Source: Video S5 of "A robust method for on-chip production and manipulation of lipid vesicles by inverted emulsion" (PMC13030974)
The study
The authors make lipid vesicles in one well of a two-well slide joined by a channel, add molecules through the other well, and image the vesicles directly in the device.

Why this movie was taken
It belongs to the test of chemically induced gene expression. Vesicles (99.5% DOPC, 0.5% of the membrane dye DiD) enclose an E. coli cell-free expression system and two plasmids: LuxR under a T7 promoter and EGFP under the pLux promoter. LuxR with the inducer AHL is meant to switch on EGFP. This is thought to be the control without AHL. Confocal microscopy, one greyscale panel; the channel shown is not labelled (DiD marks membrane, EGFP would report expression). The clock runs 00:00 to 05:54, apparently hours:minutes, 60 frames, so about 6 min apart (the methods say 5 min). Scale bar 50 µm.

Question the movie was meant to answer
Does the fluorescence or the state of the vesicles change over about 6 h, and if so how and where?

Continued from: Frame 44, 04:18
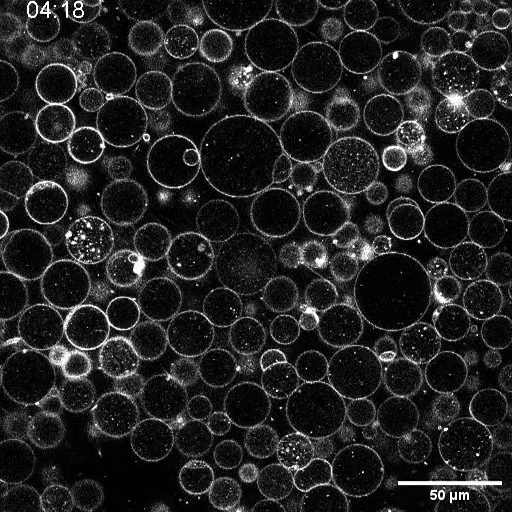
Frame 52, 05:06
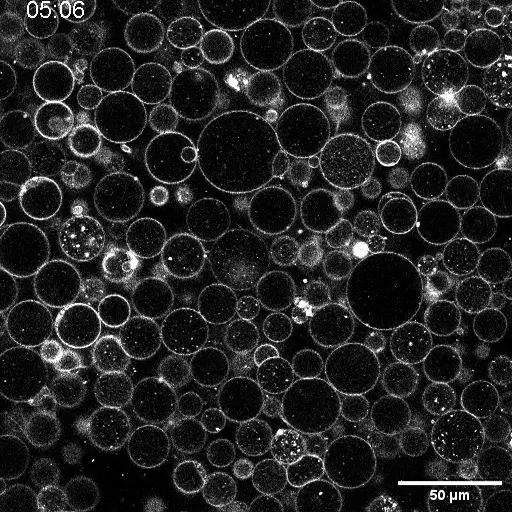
The synthetic cells still show no even EGFP-like glow at 05:06 and no clear rupture, so if this channel records EGFP, pLux remains silent or weakly leaky nearly five hours in, when the companion AHL-induced vesicle is at full brightness. Failed expression would look the same. The large faint vesicle's haze is stronger than at 04:18, but it fades and returns with the optical section and its patch has wandered across the lumen since 01:30, so it is probably another vesicle or membrane outside the plane, not reporter build-up.

The optical section keeps reversing. A compact, lipid-rich body beside the largest clear vesicle, present on and off since 03:36, is bright at 04:24, absent at 04:36 and 05:00, and bright again at 05:06. A nearby thin strand does roughly the opposite. Both therefore sit at different heights and are held in place rather than drifting freely.

The docked enclosed vesicle keeps its contact, and the nested pair keeps its crescent of host lumen through these height changes. The speckled vesicle between the large clear ones also stays. The waisted vesicle has a shallower dent at 05:06 but was clearly indented at 05:00, so this is probably another height effect rather than relaxation.

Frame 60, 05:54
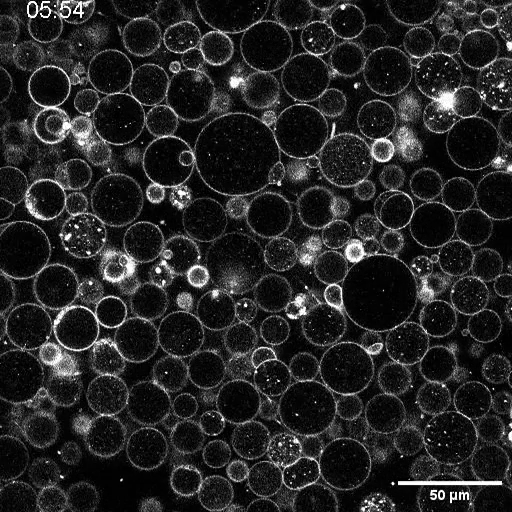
The synthetic cells end the movie at 05:54 with no even EGFP-like glow and no clear rupture. Across 44 vesicles followed since 01:12, lumen signal stays flat or falls slightly and rims dim by about a fifth, as expected if the membrane dye bleaches. If this channel records EGFP, pLux stayed silent or only weakly leaky; inactive extract, or a DiD-only channel, would look the same. The large faint vesicle's haze is brightest at 05:30, now close to the wall opposite its early position, and never spreads through the lumen.

Small vesicles still move between the packed ones. A thin-rimmed, speckled one about 8 µm across enters a gap beside the large faint vesicle by 05:30 and stays until 05:42; at 05:48 and 05:54 a different, thick-rimmed vesicle about 10 µm across fills the spot. A teardrop-shaped vesicle, a small bright section at 04:24, opens against the largest clear vesicle from 05:30; its tapered end may be pulled by a tether or squeezed between neighbours. The lipid-rich body nearby also opens into a thick-rimmed ring, so it is a vesicle.

Nested compartments are retained: the docked vesicle keeps its wall contact and the nested pair its crescent. The waisted vesicle stays dented between its neighbours.

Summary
Each synthetic cell is a DOPC vesicle enclosing cell-free extract. T7 polymerase should make LuxR, but LuxR normally needs AHL to activate pLux and EGFP. No step of that circuit is directly visible here. The vesicles, mostly 10–35 µm across, begin crowded, with bright membranes and dark, often speckled lumens. The layer drifts together by about 50 µm in the first hour, then nearly stops. Lumens never gain a population-wide even glow.

Most apparent filling, opening or collapse repeats with optical height, which cycles about every 22 minutes and so probably reflects the microscope. No burst is established: the vesicle that turned to haze at 00:36 is closed again by 00:48. Some changes outlast the cycle. One speckled vesicle leaves the section between 01:06 and 02:18 and probably returns by 04:12. Another vesicle enters from 02:36 and from 03:36 shows a second, outer membrane, probably a large vesicle nested in a slightly wider host. A third becomes waisted from 01:36.

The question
The movie answers this partly. The vesicles' state changes little: the population stays closed and unfused, with drift, rearrangement and moving specks. Across 44 vesicles followed from 01:12 to 05:54, lumens do not brighten on average (about 14 to 12.5 of 255 grey levels), while rims dim by about a fifth, probably by bleaching. The large faint vesicle's haze follows focus and wanders across the lumen, so it does not show expression.

The companion two-colour movie, taken to be the AHL case, gives the contrast: one lumen starts to brighten after about 1.5–2 hours, is half-way near 03:20 and saturates by about 05:00. Only frames after about two hours therefore test induction here. If this channel records EGFP, the result fits little pLux leak without AHL. It cannot establish that: the channel is unlabelled and may be DiD only, display scaling may differ, and inactive extract would look alike.

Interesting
1. One vesicle changes from round at 01:30 to waisted by 02:00 and stays so to 05:54. Its two dents follow adjoining vesicles, so a slack membrane squeezed by its neighbours is likely; two vesicles joined by a neck is unlikely, since it began as one round compartment. Z-stacks, and osmotic swelling to remove spare membrane, would test this.

2. A docked enclosed vesicle holds one place on its host's wall for two hours, moves about 50–60° round it between 02:06 and 02:36, then stays again. Contact is likely, mechanism unknown: sliding adhesion, host rotation or buoyancy could each do it. Fast 3D tracking with wall landmarks, and density-matched solutions, would separate these.

3. In one heavily speckled lumen, specks become fewer (about 23 to 15 per section) and larger (mean area about 1.5 to 2.4 µm²) between the first and last hour, while a finely speckled lumen shows no coarsening. Aggregation may depend on each vesicle's contents. Confidence is moderate, because height and bleaching alter counts. Labelled lipid, protein and DNA, plus extract-free vesicles, could identify the specks.

